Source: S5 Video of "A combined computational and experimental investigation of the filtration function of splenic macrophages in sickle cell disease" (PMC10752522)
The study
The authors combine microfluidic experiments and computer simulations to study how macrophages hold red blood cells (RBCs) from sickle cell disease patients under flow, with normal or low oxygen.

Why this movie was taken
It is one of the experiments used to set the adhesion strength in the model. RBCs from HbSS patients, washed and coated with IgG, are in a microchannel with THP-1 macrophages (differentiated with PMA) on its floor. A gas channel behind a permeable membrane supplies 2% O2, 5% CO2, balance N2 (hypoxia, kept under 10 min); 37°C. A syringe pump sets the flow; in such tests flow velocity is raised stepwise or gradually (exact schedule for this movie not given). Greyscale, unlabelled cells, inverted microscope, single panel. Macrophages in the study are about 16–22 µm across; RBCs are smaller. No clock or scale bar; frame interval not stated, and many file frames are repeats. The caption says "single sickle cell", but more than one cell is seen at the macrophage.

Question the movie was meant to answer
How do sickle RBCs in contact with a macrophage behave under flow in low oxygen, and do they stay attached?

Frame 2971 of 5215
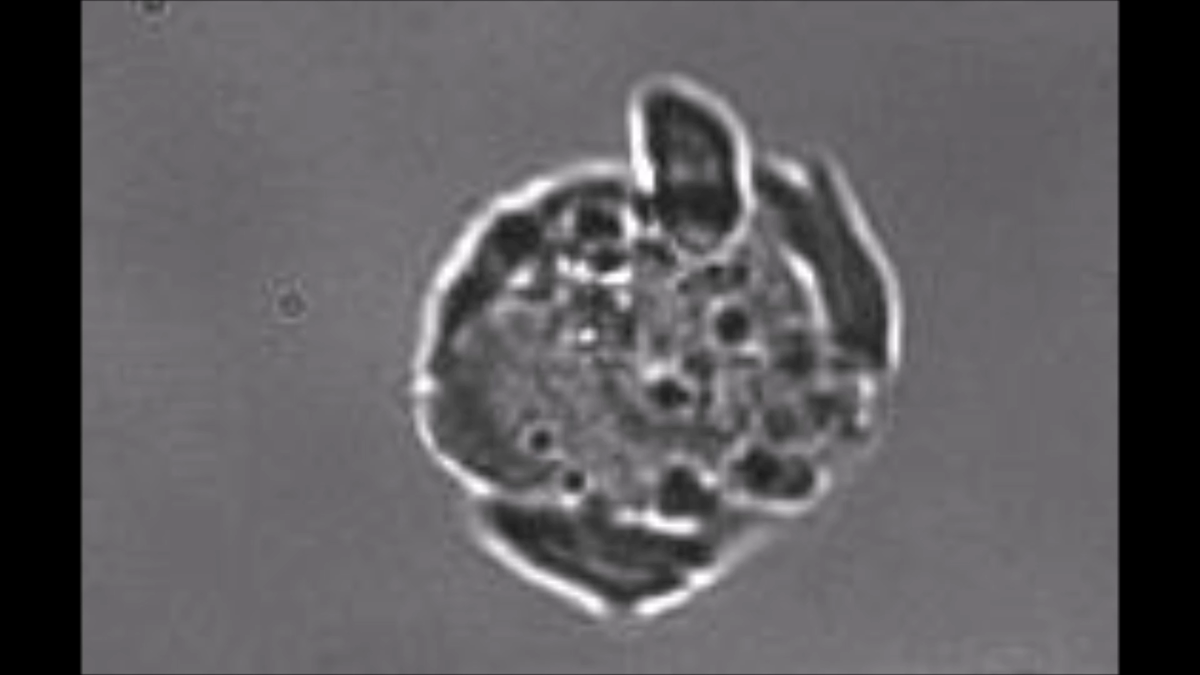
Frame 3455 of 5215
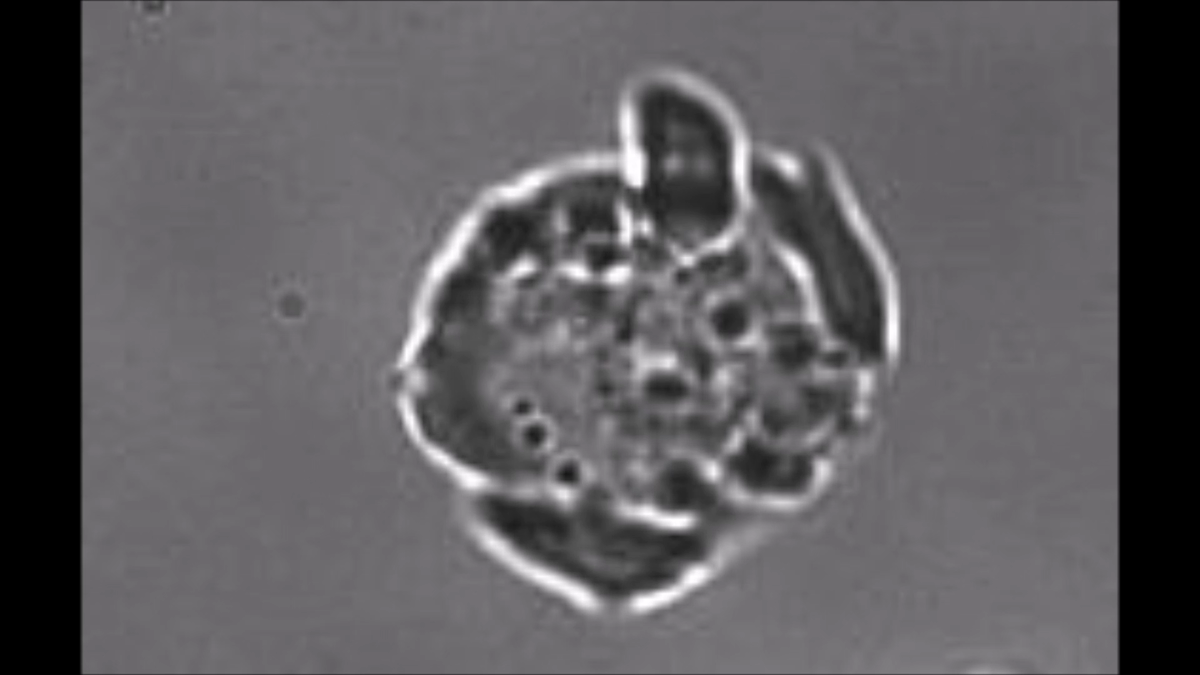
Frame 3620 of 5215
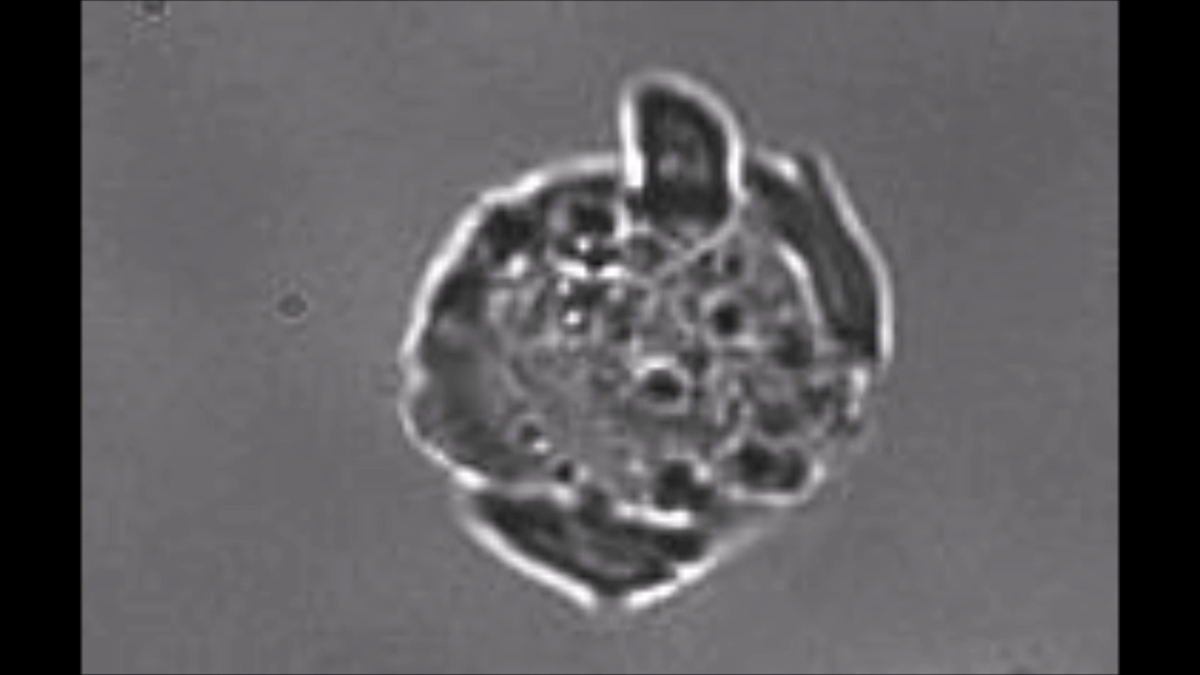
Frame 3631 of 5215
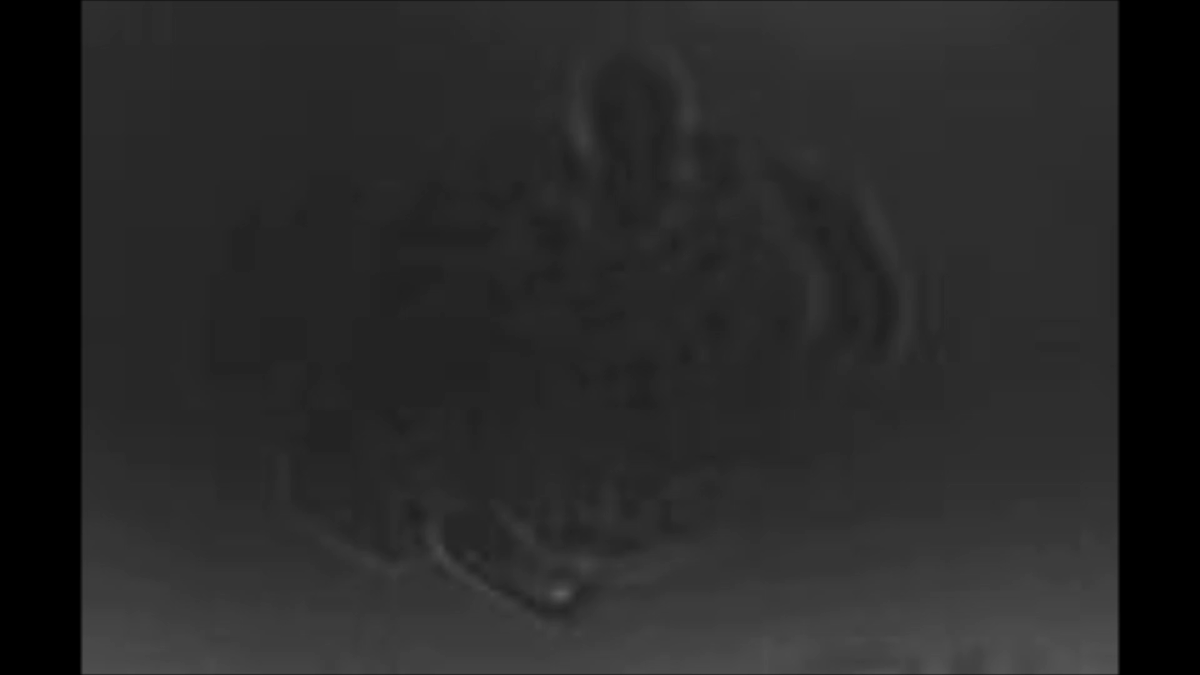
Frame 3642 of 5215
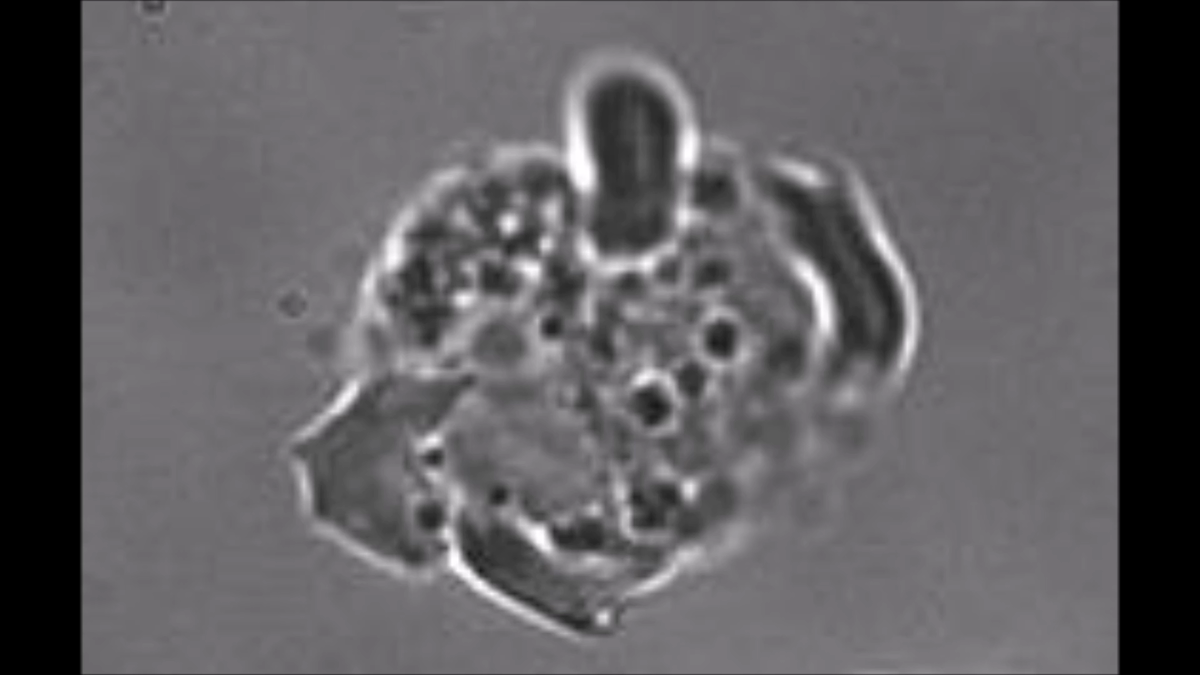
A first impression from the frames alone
The small jerks may act as an internal clock of pump rate, recovering relative flow that the movie does not state. From the notes' tracking: jerks recur about every 60-80 frames before the recording break and about every 55-65 frames after it, then cease at the recoil near 4789. Inference: if each jerk is one step of a syringe-pump motor, its frequency should scale with the set flow rate, and the stop at 4789 would mark the pump being stopped. The shorter interval would then suggest a slightly higher setting after the break. Repeated file frames, and a possible change of frame rate across the break, could also produce it.

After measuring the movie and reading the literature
Cell jerks quicken like a rising pump
In one movie, a macrophage and its attached sickle red cells are tugged together by jerks that come closer together and then stop as the cells spring back, which fits pulses from the pump driving the flow, but no pump record or independent flow measurement was available to test this.

The test that matters, comparing jerk rate with a pump log or measured flow, cannot be run: no log is published, and no free cells cross the left background after about frame 1351. The best available substitute, S14 with its stepped velocity, came out against a simple clock: no stable rhythm (5 of 36 tests).

What is seen comes from one macrophage and its attached sickle cells. Five of five tracked patches jerk leftwards together (correlation 0.80-0.98), unlike two dust specks (-0.20 to +0.03). The dust may be in the optics, so it rules out image jitter but not stage motion. Unequal movement, up to fourfold after the break, argues against the stage; in 2600-3619 the motion is nearly rigid. Each jerk is a fast pull of about 2 px, then partial rebound or slow recovery.

The jerks are not at two fixed intervals. They quicken across 13 retained pre-break events (81 to about 60 frames) and 18 post-break events (54 to about 48). I left out one of 14 detected pre-break events, 3232, which breaks the sequence. Only 7 of 16 windows reach p<0.05, the plain spectrum before the break is not significant (p=0.73), and most jerks after 4350 are weak. Changing-frequency models still fit better than a fixed period (43% against 15%; 47-63% against 36%), with chirp shuffles and dust at most 28%, but from 12 shuffles and with no null for the step model. Jerks start irregularly near 1153. At 4789 five of five patches spring right, and no later jerk is detected.

A pulsing syringe pump, turned up and then stopped, fits best (0.60). That quickening reflects rising flow is less sure (0.45). Only every ninth frame is available, so aliasing and uneven playback remain possible, and an early spectral peak sits at the sampling limit. A single motor step is probably too small; a drive or plunger cycle is likelier, on assumed timing.

Other movies help little: S3 has a weak 22-frame shaking in one of four windows, S1 no obvious train. Periodic disturbance from a Harvard syringe pump is published (PMC5378403), as are motor and screw oscillations (PMC10007838). Only the reading through adherent cells is new, and it is untested. The source passages, figures and supplements opened do not report the pulses. This is a modest technical note about possibly pulsed loading, not a biological finding.

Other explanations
(1) Operator raising flow in small increments, one per jerk: 0.12. For: velocity was raised until detachment; lean accumulates. Against: rebound, and 54-frame regularity in 3853-4294 (9 events, CV 0.05). Not excluded.
(2) Another periodic flow source (gas line, tubing, bubble): 0.10. For: no stable rhythm in S14. Against: quickening.
(3) Stage vibration: 0.06, raised because dust in the optics would not move with the stage and 2600-3619 motion is nearly rigid. Against: up to fourfold unequal motion after the break, and abrupt end with the recoil.
(4) Macrophage contraction: 0.03. Against: shared one-way pulls and common recoil.
(5) Repeated frames or encoding as cause of motion: 0.03. Against: dust does not move. Uneven playback could still distort intervals (0.15); not testable here.
Other or unknown: 0.06.
Separate from cause, aliasing: a true period near 8 or 11 file frames would look like 50-80. About 0.10, given the 18-frame early peak; it would void the numerical gain. The small shared dy spikes remain unexplained.

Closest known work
Nearest, opened: PMC5378403. A Harvard PHD2000 syringe pump at constant rate gave periodic interface fluctuations, 'slow drift with a period rapid displacement'. Same: pump maker and sawtooth-like disturbance. Left as new: seeing it in adherent cells, and using its frequency as a relative flow clock (untested).
PMC10007838 (opened): syringe pumps oscillate through motor motion and lead-screw imperfections; the Lab Chip papers it cites were not opened.
PMC7231304 (opened): stepper pulses and their damping; no cells.
PMC9963977 (opened): sister study; sickle RBC stays on macrophage up to ~1 mL/h; no pulses in the passages found.
Open-PMC searches found no flow history read from jerks of adherent cells.

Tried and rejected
Two fixed intervals: replaced by quickening. Onset at 2737: jerks from about 1153. FFT/autocorrelation 2650-3619: no significant period, p=0.73. Dust as proof against stage motion: withdrawn, since dust may be in the optics; unequal patch motion used instead. Background particles as flow meter: none after about 1351. Creep speed as flow proxy: does not follow frequency. S14 calibration: no stable rhythm, 5 of 36 tests. Duplicate timing from background noise: uninformative here, though differencing finds S3 duplicates. Event 3232 was left out of the trend test by hand; the test was not repeated with it. Not run: period test on S1, null for the step model, test of chirp against constant.

